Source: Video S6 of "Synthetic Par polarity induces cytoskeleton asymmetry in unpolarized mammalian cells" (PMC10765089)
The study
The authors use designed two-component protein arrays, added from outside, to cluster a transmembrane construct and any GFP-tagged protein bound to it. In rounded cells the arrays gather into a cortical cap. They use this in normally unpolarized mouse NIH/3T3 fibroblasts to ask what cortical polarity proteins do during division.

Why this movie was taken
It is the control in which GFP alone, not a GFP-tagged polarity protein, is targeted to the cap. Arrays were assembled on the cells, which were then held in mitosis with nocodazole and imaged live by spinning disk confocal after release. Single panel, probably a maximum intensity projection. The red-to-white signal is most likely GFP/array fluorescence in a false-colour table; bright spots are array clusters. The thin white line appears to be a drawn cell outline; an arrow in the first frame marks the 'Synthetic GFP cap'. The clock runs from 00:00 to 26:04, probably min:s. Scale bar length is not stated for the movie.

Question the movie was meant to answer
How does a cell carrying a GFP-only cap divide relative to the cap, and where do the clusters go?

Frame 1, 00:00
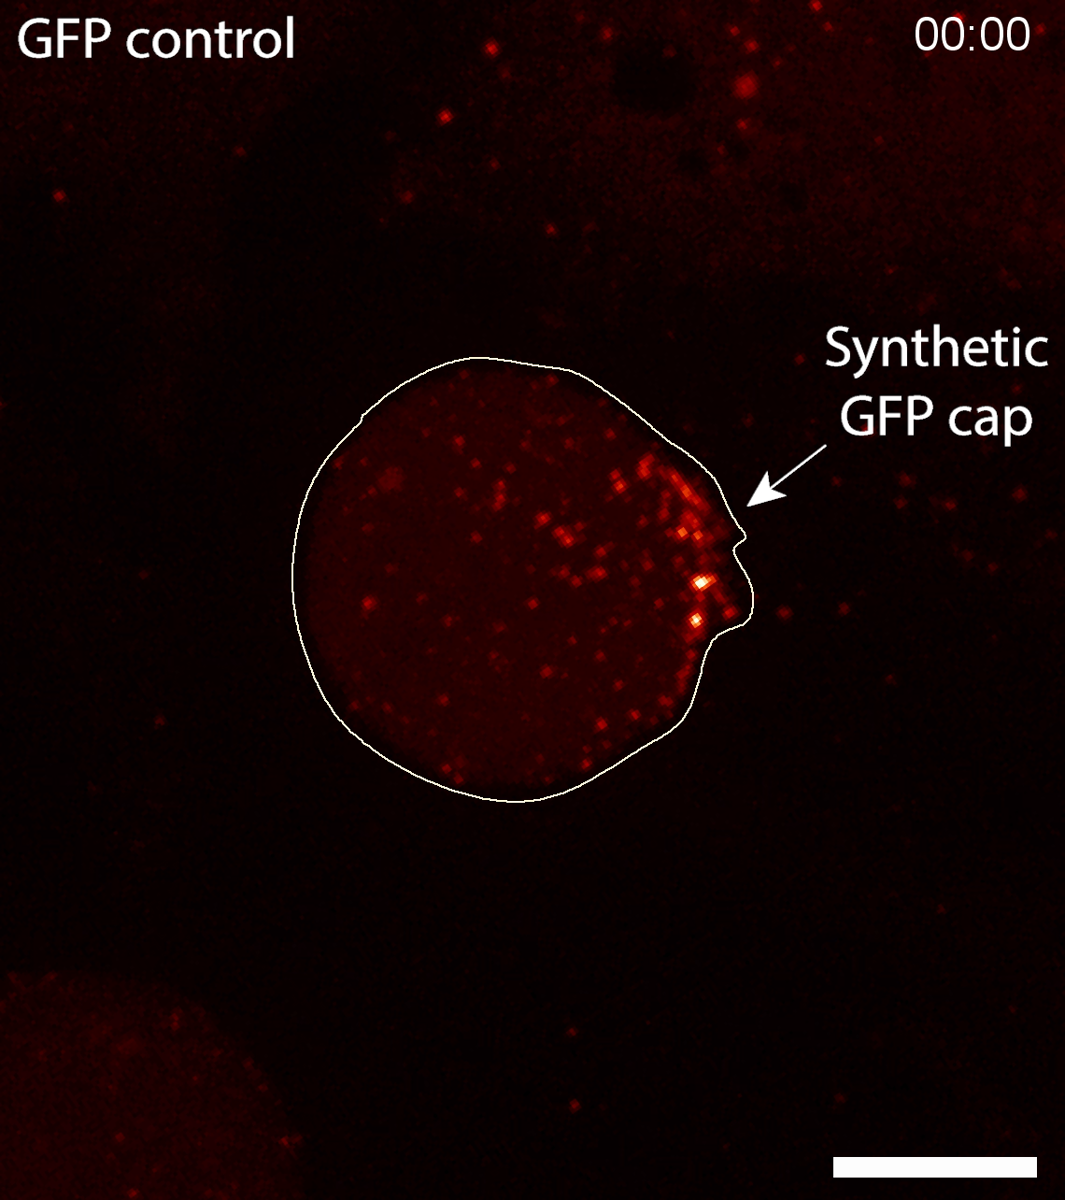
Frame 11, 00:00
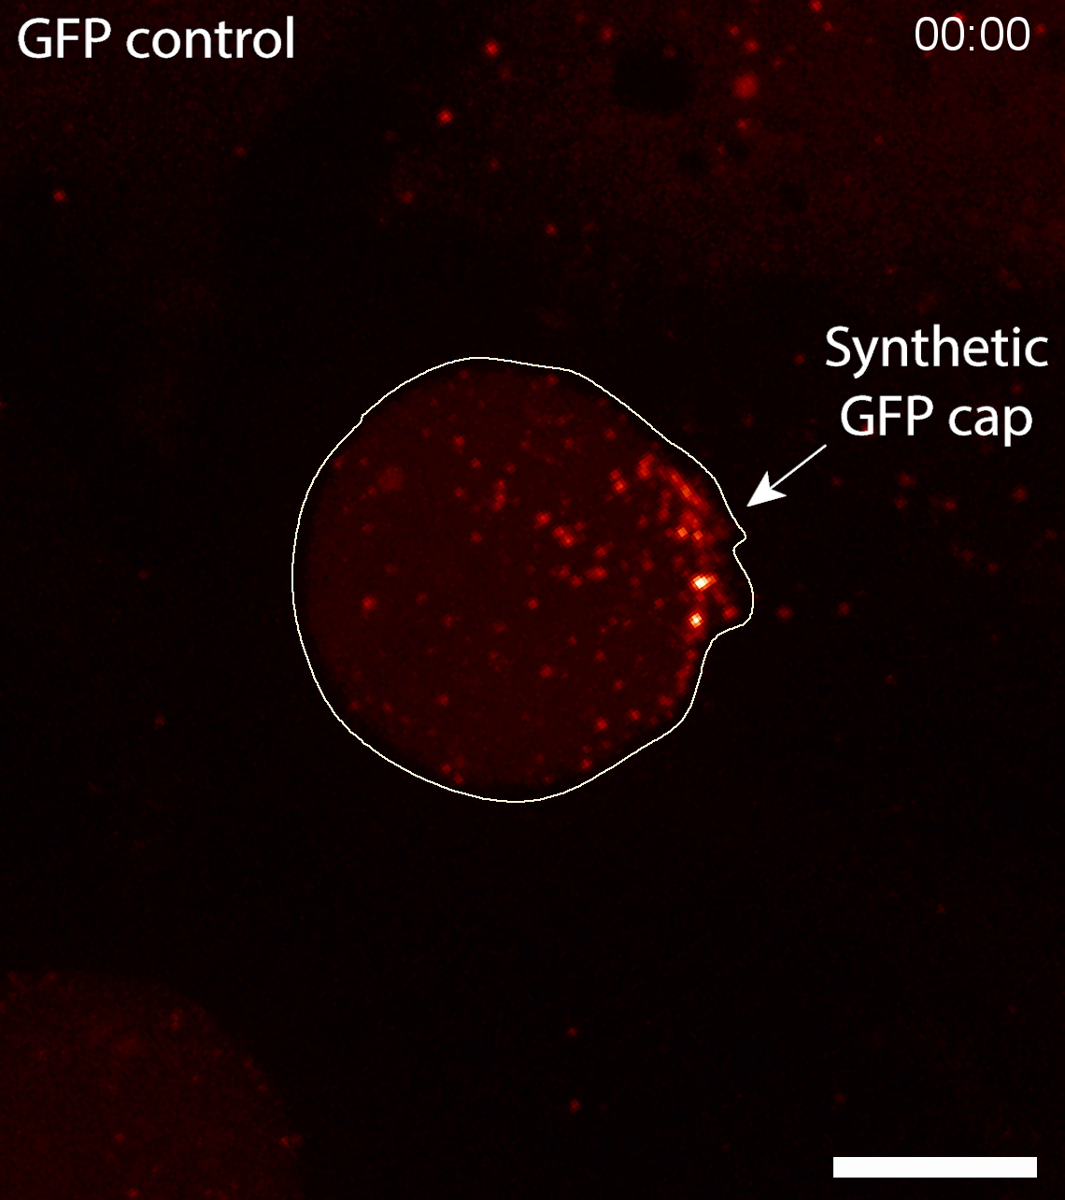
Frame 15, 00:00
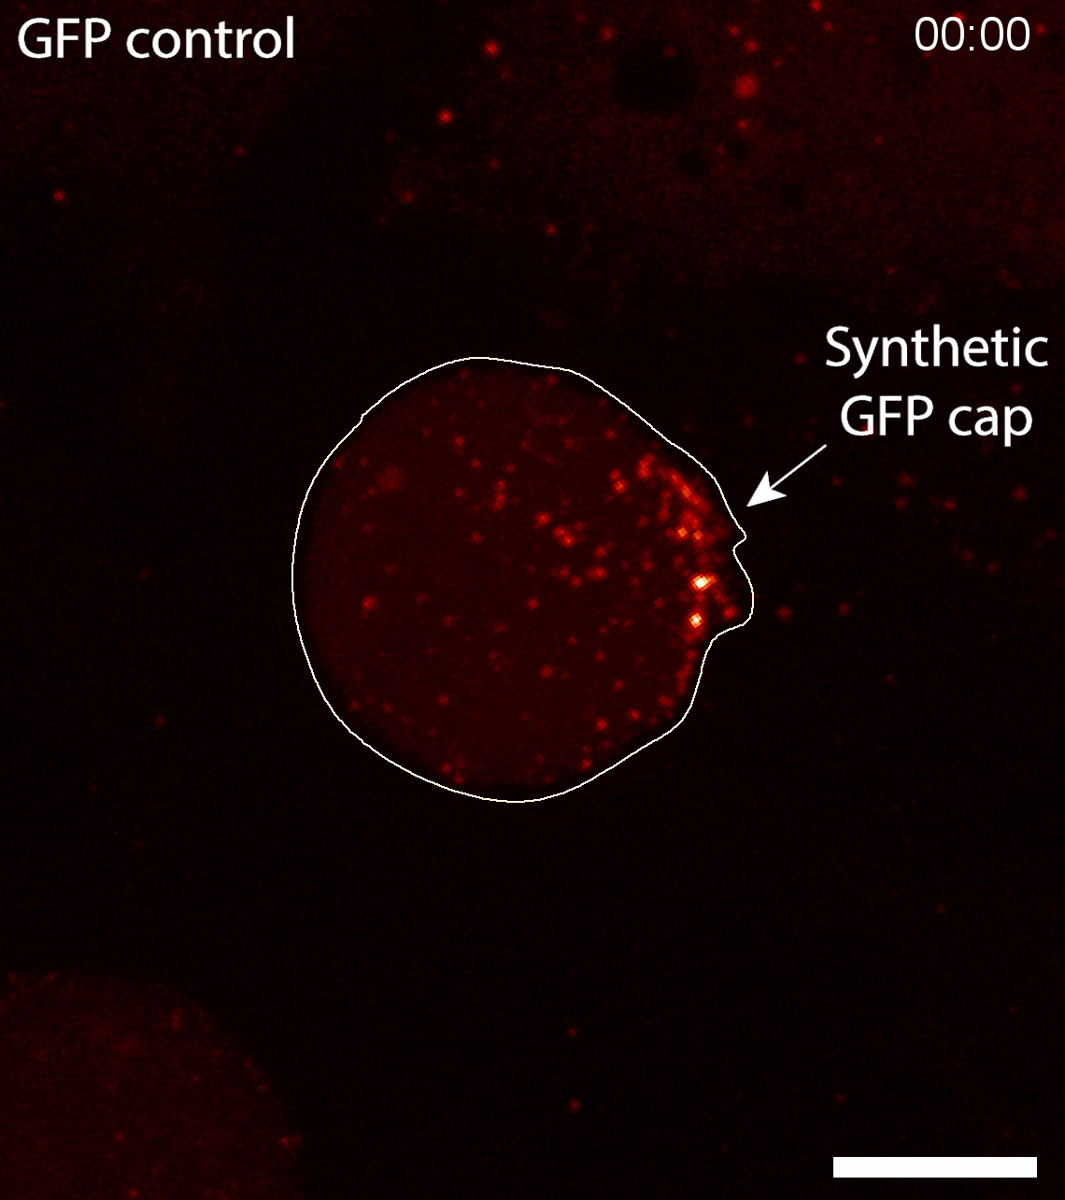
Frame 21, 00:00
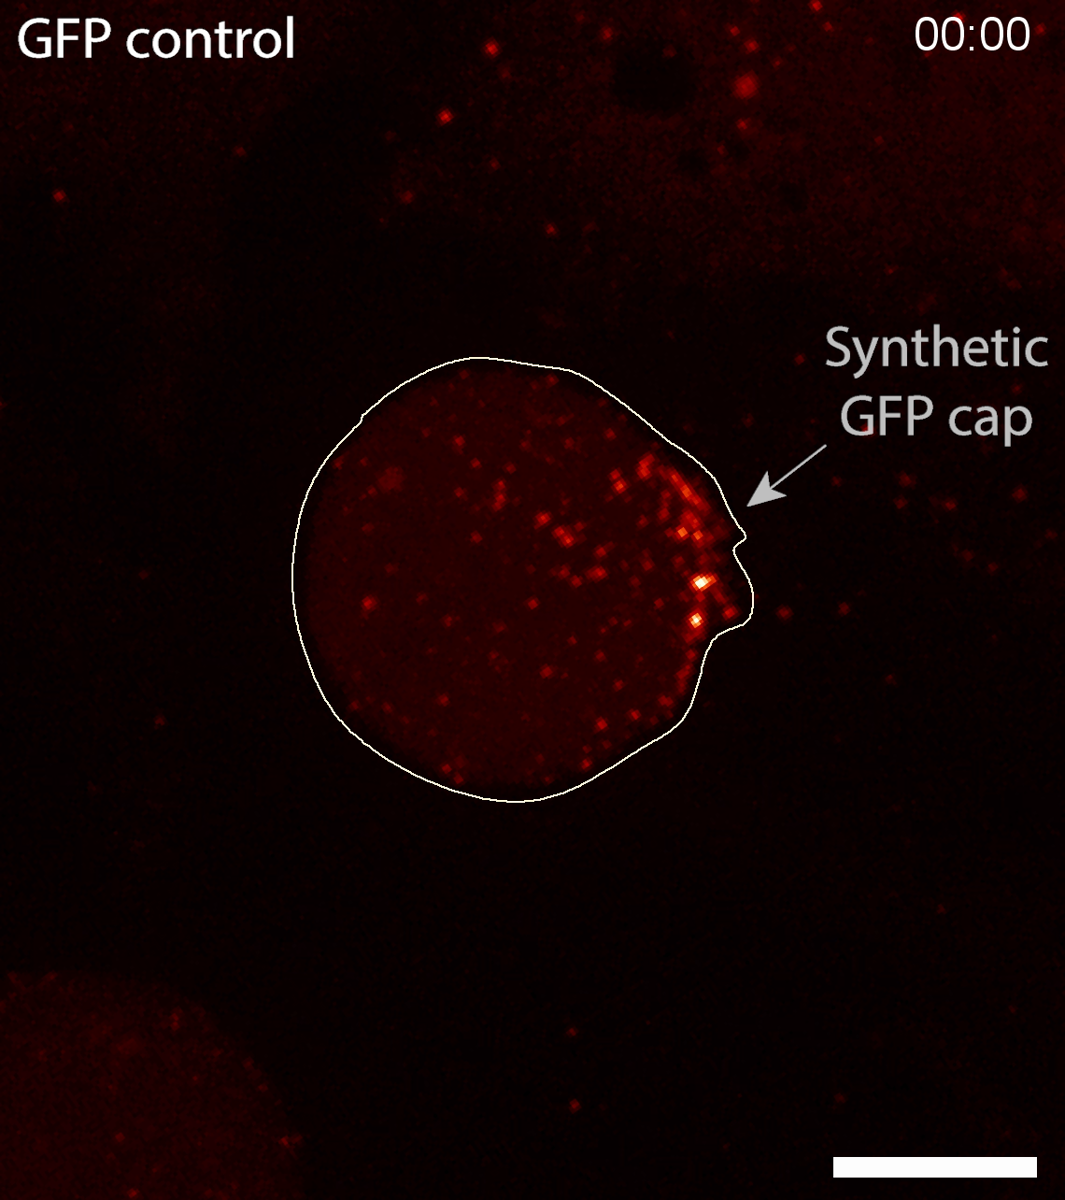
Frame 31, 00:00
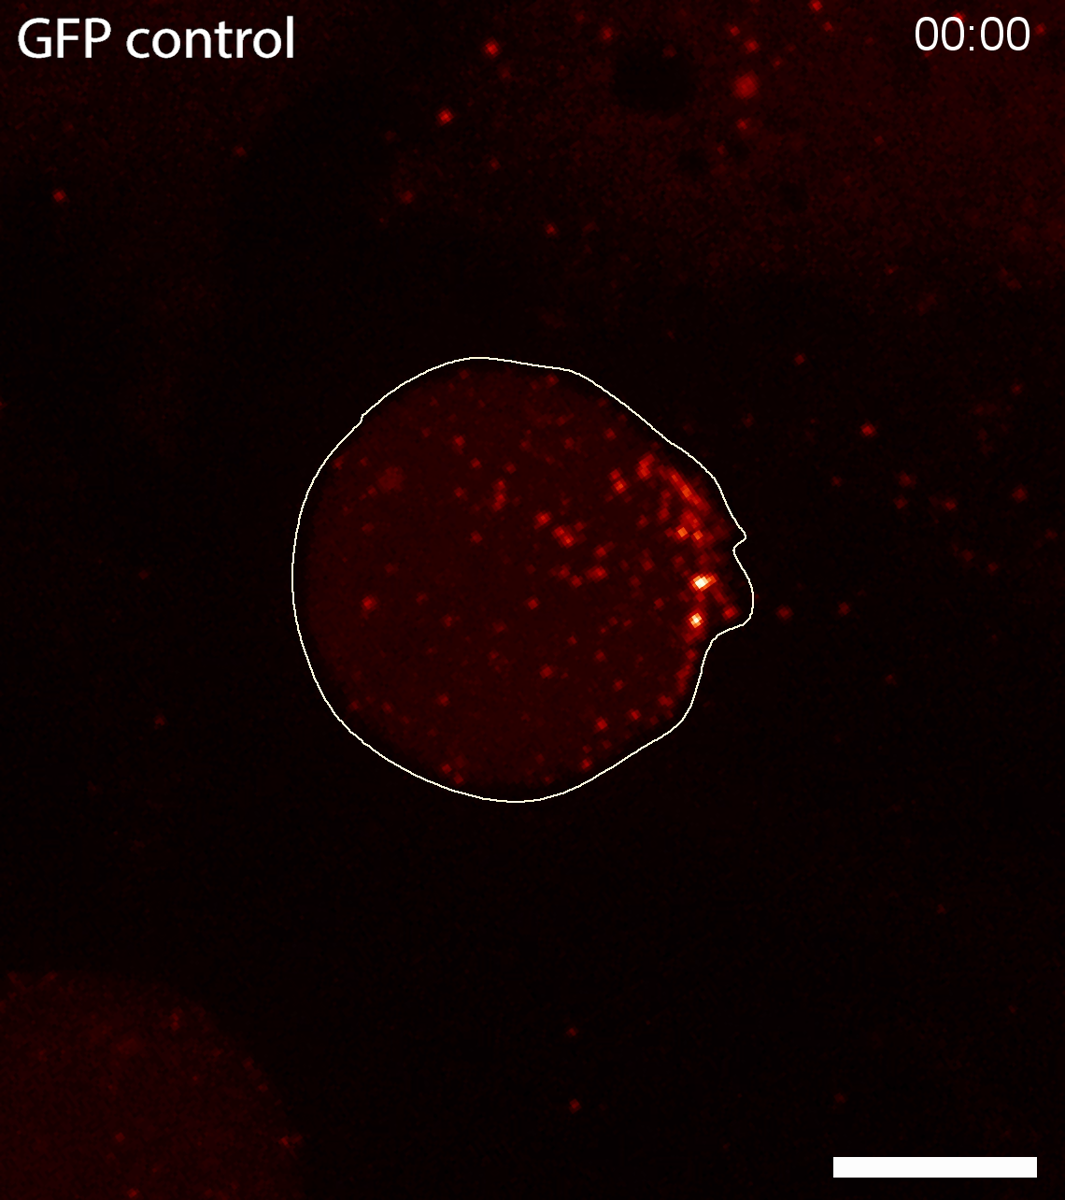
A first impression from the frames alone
Passive cross-linked membrane clusters gather into a belt around the equator while the poles clear. Seen: at 00:00 dim clusters dot most of the cell and the dense group sits on one side. At 06:31 both polar regions are nearly empty, and clusters form a belt that reaches the furrow opposite the cap, where the rim had held few. At 13:02 clusters crowd beside the division site. The cap's starting position explains the cap-side part of the belt but not the group at the opposite furrow. Known: long-range cortical actin flow is described as small in human epithelial cells (PMC5673306). Inference: large, endocytosis-resistant clusters coupled to the cortex may be swept or compacted by the contracting equator, or thinned at the poles by membrane expansion. If so, GFP-only arrays would report cortical mechanics, and some equatorial enrichment of array-bound proteins would not need polarity activity.

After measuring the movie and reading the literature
Surface clusters bunch at one dividing cell's waist
In one dividing mouse fibroblast carrying inert protein clusters on its surface, the clusters became concentrated in a belt around the waist, including on the side away from the original cap, but whether each cluster moved there and what moved it was not tested.

First, what is missing. The claim that clusters travel to the equator needs tracks, depth, a cortex or membrane label and a myosin test. None can be had from this projected, single-colour movie with five time points 6.5 min apart. The cause is untested.

What is seen is a belt in one cell. Between 00:00 and 06:31 the share of clusters near the future furrow rises from 37% of 102 to 57% of 88, while that zone's share of projected area falls. Away from the cap it goes from 20% of 35 to 56% of 36. A map that keeps local surface area predicts 6 of 31 there, against 19 of 33 seen (p=0.002); on the cap side there is no excess (p=0.15). The first reader was right that the cap's position does not explain the far side.

The second half of the observation is weak. The poles keep nearly the same share of clusters (24.5% to 22.7%; intensity 10.0% to 9.8%), and only density relative to projected area falls at the upper pole. The poles thin; they do not clear.

Repeats are poor. Density at the equator rises in 4 of 4 other division movies, but these carry Par or aPKC arrays, geometry and cap spreading contribute, and the change in share has p<0.05 only in aPKC (1 of 4); in kinase-dead aPKC it is flat, although clusters visibly fill its furrow. A second GFP cell, Fig. 4A, shows no clusters at the early furrow opposite its cap. So the far-side belt is measured in one GFP cell and not seen in the other at an earlier stage.

The best reading remains gathering by the contracting equator, at about 50%. Tilting is unlikely but allowed if each spot's depth is free (up to 71%; otherwise 47-48%). Internal vesicles are also possible. The literature is mixed: actomyosin shifts from poles to equator in anaphase (abstract), yet human cells show minimal lateral actin movement and beads on detached Dictyostelium do not follow the flow.

The source paper prints what appears to be the same cell in Fig. S2H, belt included, to show that caps dissolve on spreading. I found no description of the belt in the passages read; Fig. S8 was not opened. This is a modest, single-cell example of a known kind of movement, useful mainly as a caution when reading equatorial array signal.

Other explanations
1) Tilt or roll before furrowing, about 20%. For: if every spot may choose its near or far face, some orientation gives 71% at the equator, so a tilt is not excluded. Against: rotation about the division axis cannot change axial position; with all spots on the near face or random faces no trial orientation exceeds 47-48%, against 57% seen.
2) Shape change and projection alone, about 15%. For: it accounts for the cap side and for part of the rise in other movies; the real cell need not be axisymmetric. Against: predicts 6/31 on the left, 19/33 seen.
3) Internalised or recycling vesicles at the furrow, about 15%. For: a projection cannot separate inside from surface; held over 12 h. Against: the paper states that arrays evade endocytosis. Not tested here.
4) Focus or brightness change: total spots fall 102 to 88, which does not readily give 19 left equatorial spots where about 6 of 31 were expected. Unlikely alone.

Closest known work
Nearest opened: PMC5673306, human cells, the equatorial actin network contracts in place with minimal lateral movement toward the equator; it labels actin, not surface clusters. PMC12849310 (opened): Dictyostelium cortex flows but surface beads and membrane do not; different organism, opposite outcome for surface particles. Left as new against these: an equatorial excess of external arrays in one mammalian cell.
PMC6784142 opened by keyword only, nothing on surface particles found. Abstract or opening only: PMC8490981, polar loss and belt of actomyosin; PMC5117871, flow to the equator in C. elegans; PMC6524966, neuroblast Par patches.
From memory, unverified: Wang, Silverman and Cao 1994 tracked surface receptors in dividing mammalian cells moving toward the equator; the title search did not return it. If right, it removes most of the novelty.

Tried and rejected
A first count in the other movies used convex-hull masks that took the drawn outline for polar spots; redone with the outline blanked. My claim of general polar clearing was dropped: spot and intensity shares at the poles barely change. My claim that geometry explains all of S10 was narrowed to 'no change in share' (p=0.90). Single-cluster tracking was not possible at 6.5 min. S2 could not be opened.

